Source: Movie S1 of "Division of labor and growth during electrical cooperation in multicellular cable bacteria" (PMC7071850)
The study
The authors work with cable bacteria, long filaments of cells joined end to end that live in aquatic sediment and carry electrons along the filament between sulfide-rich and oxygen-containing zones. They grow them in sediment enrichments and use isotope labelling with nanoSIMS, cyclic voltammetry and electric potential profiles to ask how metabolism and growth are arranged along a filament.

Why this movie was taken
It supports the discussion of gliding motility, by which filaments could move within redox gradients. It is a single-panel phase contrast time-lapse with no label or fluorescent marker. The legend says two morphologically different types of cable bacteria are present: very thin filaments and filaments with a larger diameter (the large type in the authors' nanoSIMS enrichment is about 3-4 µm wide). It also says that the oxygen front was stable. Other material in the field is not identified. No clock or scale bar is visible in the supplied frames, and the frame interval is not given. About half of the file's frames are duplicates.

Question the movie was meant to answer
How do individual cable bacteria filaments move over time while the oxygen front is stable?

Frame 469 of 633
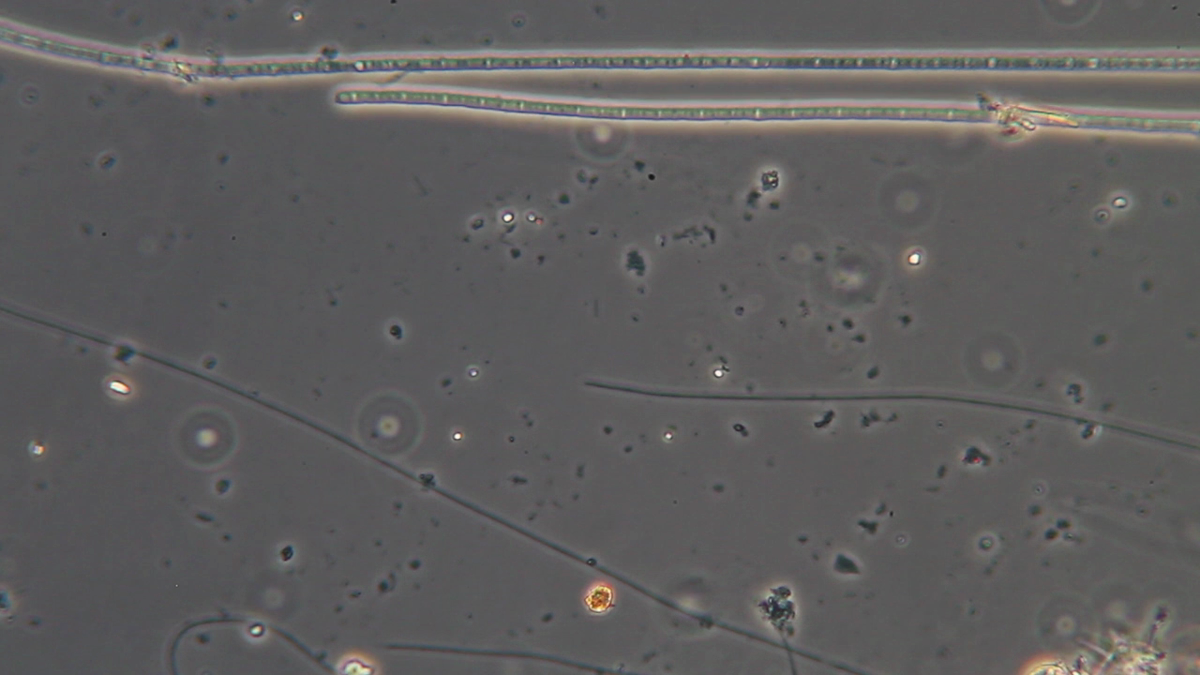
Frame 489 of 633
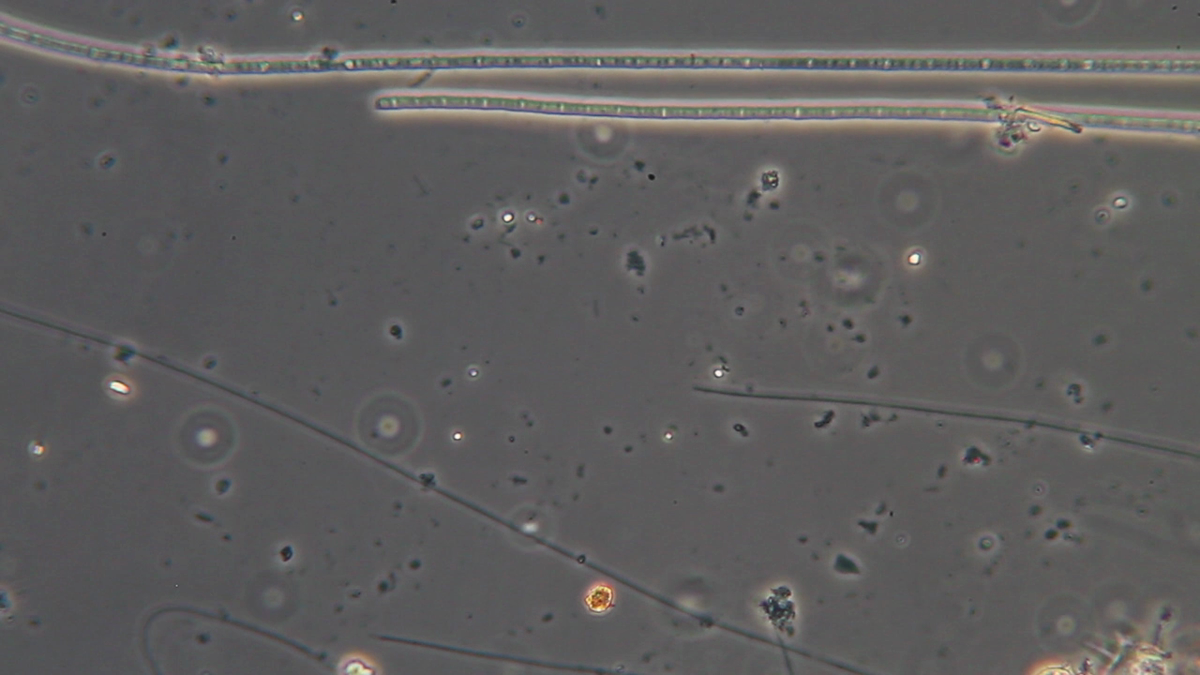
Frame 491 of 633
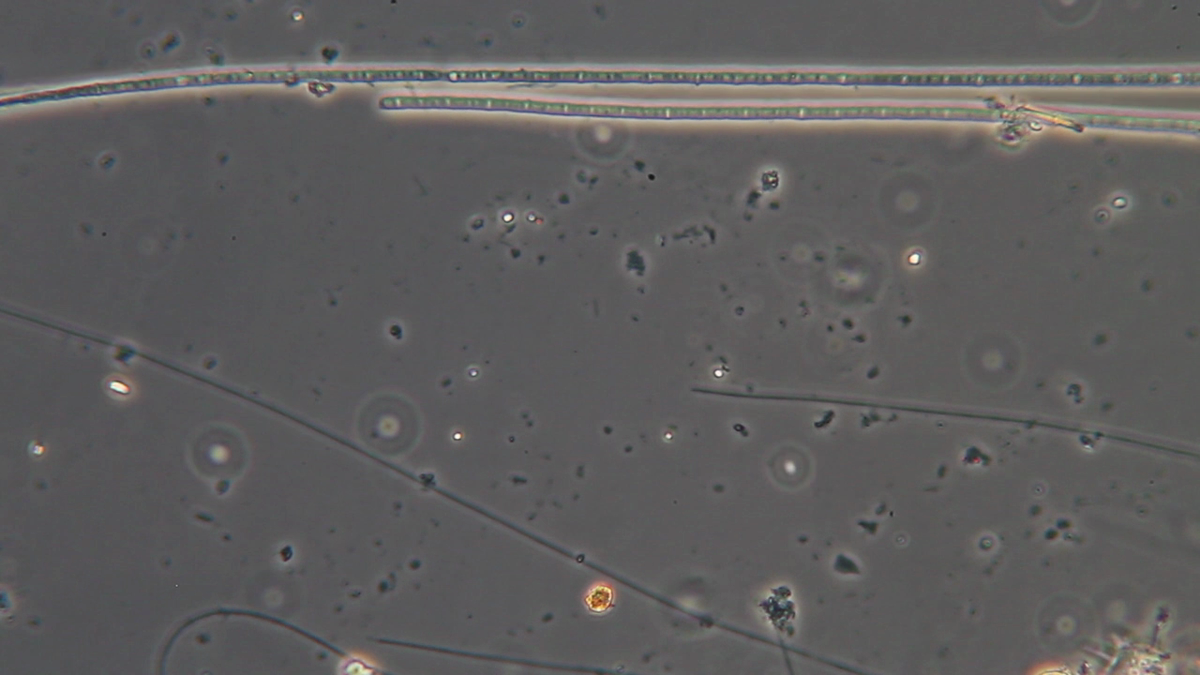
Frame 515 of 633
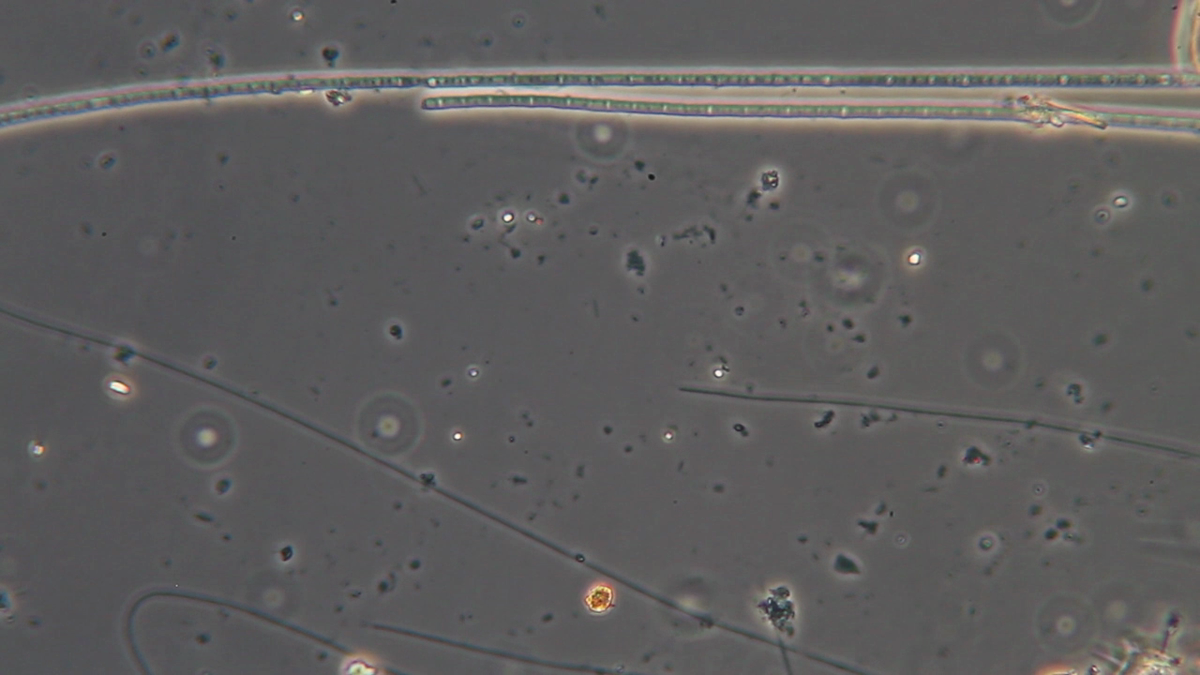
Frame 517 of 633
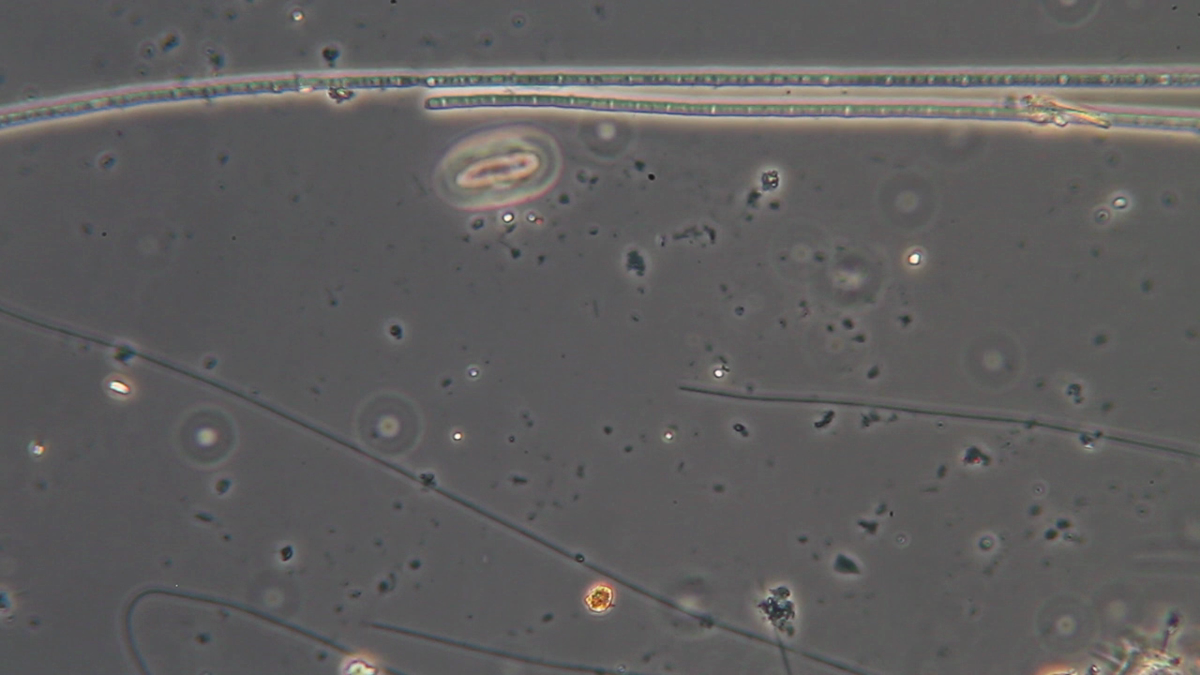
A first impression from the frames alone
Debris creeps backward along an advancing chain but jumps with it during recoil. The clump moves rearward past stationary particles while the upper chain glides forward, continues when that chain nearly stops (about 560-575), and goes on after the neighbour turns forward. In both recoils (491, 577) it jumps together with the chain. Continued transport at near-zero gliding suggests that the propulsive surface layer keeps running while the chain is held, like a spinning wheel. The contrast between slow slip and fast grip suggests a yielding, viscoelastic coupling. Stationary slime alone would leave the clump still relative to the ground, not carry it backward.

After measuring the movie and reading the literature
Stalled cable bacterium still carries debris backward
Debris stuck to one gliding cable bacterium keeps travelling backward along it, in stops and starts, even when the filament has almost stopped, which suggests that something on its surface keeps moving while the filament is held.

What cannot be settled comes first. Nothing in this file tests whether the layer carrying debris is the layer that drives gliding, or whether the filament spins. There is one movie, no clock and no scale, and the main result concerns one of two large filaments.

The authors use the movie to show that a cable bacterium can reverse suddenly. A clump of debris lands on the upper filament near frame 403 and acts as an accidental bead assay. I straightened the filament, followed its cell pattern, and tracked the clump after subtracting that pattern. Fixed particles do not drift.

The upper chain advances, slows, springs back about 95 px, advances again, slows almost to a halt and springs back once more. The clump slips rearward in 20 of 20 short windows and moves rearward over the ground in 18. It does not stop whenever the chain stops: at 561-575 the chain moves -0.05 and the clump +0.8 to +1.6 depending on tracker; at 611-633 the chain is still and the clump moves +1.24, though by then the neighbouring filament may help carry it.

The movement is not a steady conveyor. Two small particles and a trailing fragment also run rearward, so 4 of 4 cargoes do, but they pause for many frames and then ride with the chain; the clump also nearly pauses in one of five slow-chain windows. The clump also goes round the filament. Intermittent binding to moving surface elements fits best. Beads move in separate bouts on Myxococcus spores, the nearest paper I opened. I found no report for cable bacteria, but the key 2016 motility paper was not available to read.

So the "spinning wheel" idea is supported only as surface transport that continues at near-stall; calling it the propulsion motor is inference. The "slow slip, fast grip" idea is unnecessary: ordinary slip is only a few pixels in the two frames of a recoil, so any attached debris would seem to jump with the chain.

The lower filament complicates matters. Before its reversal both tracked cargoes slip toward the leading tip, the opposite of what simple rearward propulsion predicts. During its complete stall the clump moves but the small particle does not. This may hint that surface transport changes before a reversal, but it is one filament, the clump's forward slip began long before the stall, and contact with the upper filament is possible. Labelled beads on a held, isolated filament would decide it.

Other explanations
1. Ground-anchored slime. Against: the clump moves past fixed particles in 18 of 20 windows and recoils about 110 px without returning. About 5% as sole cause.

2. Strand to the lower filament. For: that filament moved right at 1.7-2.3 during much of 401-545. Against: it later moves left (-1.03 at 563-575; -0.92 at 611-633) while the clump still moves right. Under 5% before 577; surface carriage by the neighbour after 577 is about 25%.

3. Strand to something off-screen. Not seen; four cargoes that pause separately do not fit one strand. Under 5%.

4. Drift or bulk flow. Excluded by fixed particles.

5. Passive unwinding of a twisted chain inside a threaded slime sheath. Fits the side changes; the two small particles pausing at different times fit poorly. Chain spin untested. About 15%.

6. Slime flowing rearward rather than motor-borne adhesins. Also active; not separable here. Stop-and-go mildly favours discrete attachment.

7. Self-propelled live cells in the debris. Not excluded by any test; four cargoes of different shape with similar running rates (about 1.5-2.5) make it less likely. About 7%.

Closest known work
NEAREST OPENED: PMC3858216. Micron-sized beads are carried along the surface of Myxococcus spores by the Agl motor, and two beads on one spore move independently at different times. Same: surface cargo moves, in separate bouts, without the cell gliding. Different: an unrelated organism, with added beads, a mutant and an inhibitor. What is left as new: stop-and-go debris transport on a cable bacterium, continuing at near-stall.

Other papers opened:
- PMC8986121: helical SprB motion in Flavobacterium; its references include bead movement and migration affected differently by acetate.
- PMC12286601: filamentous cyanobacterium; rotation coupled to translation; complexes move through a slime tube.
- PMC11178357: cyanobacterial gliding forces favour adhesion over slime extrusion.
- PMC12093952: cable bacteria described as gliding or twitching.
- PMC11774119: review of cable bacteria methods; trench slides for motility; no surface transport in the passages read.
- PMC10036481: mentions extracellular polymers excreted as part of cable bacteria motility, citing Bjerg 2016.

Abstract only: PMC4014417, Myxococcus motors and elastic coupling to the substrate.

NOT READ: Bjerg et al. 2016, Motility of electric cable bacteria; it did not come up in searches. It is the likeliest place for an earlier report.

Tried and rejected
The first centreline trace jumped to the lower filament before 489 and was redone. Lower-clump tracker values for 161-225 were discarded (clump not properly in view). The 579 recoil correlation was not used (131 to 230 px, filaments cross). Rejected claims: drag by the neighbour before 577; a smooth, constant-rate conveyor (cargo pauses); viscoelastic grip as a necessary inference; a clean drive reversal on the lower filament. The neighbour-particle track after 613 is weak (match scores down to 0.45). One guessed PMC id opened an unrelated paper.

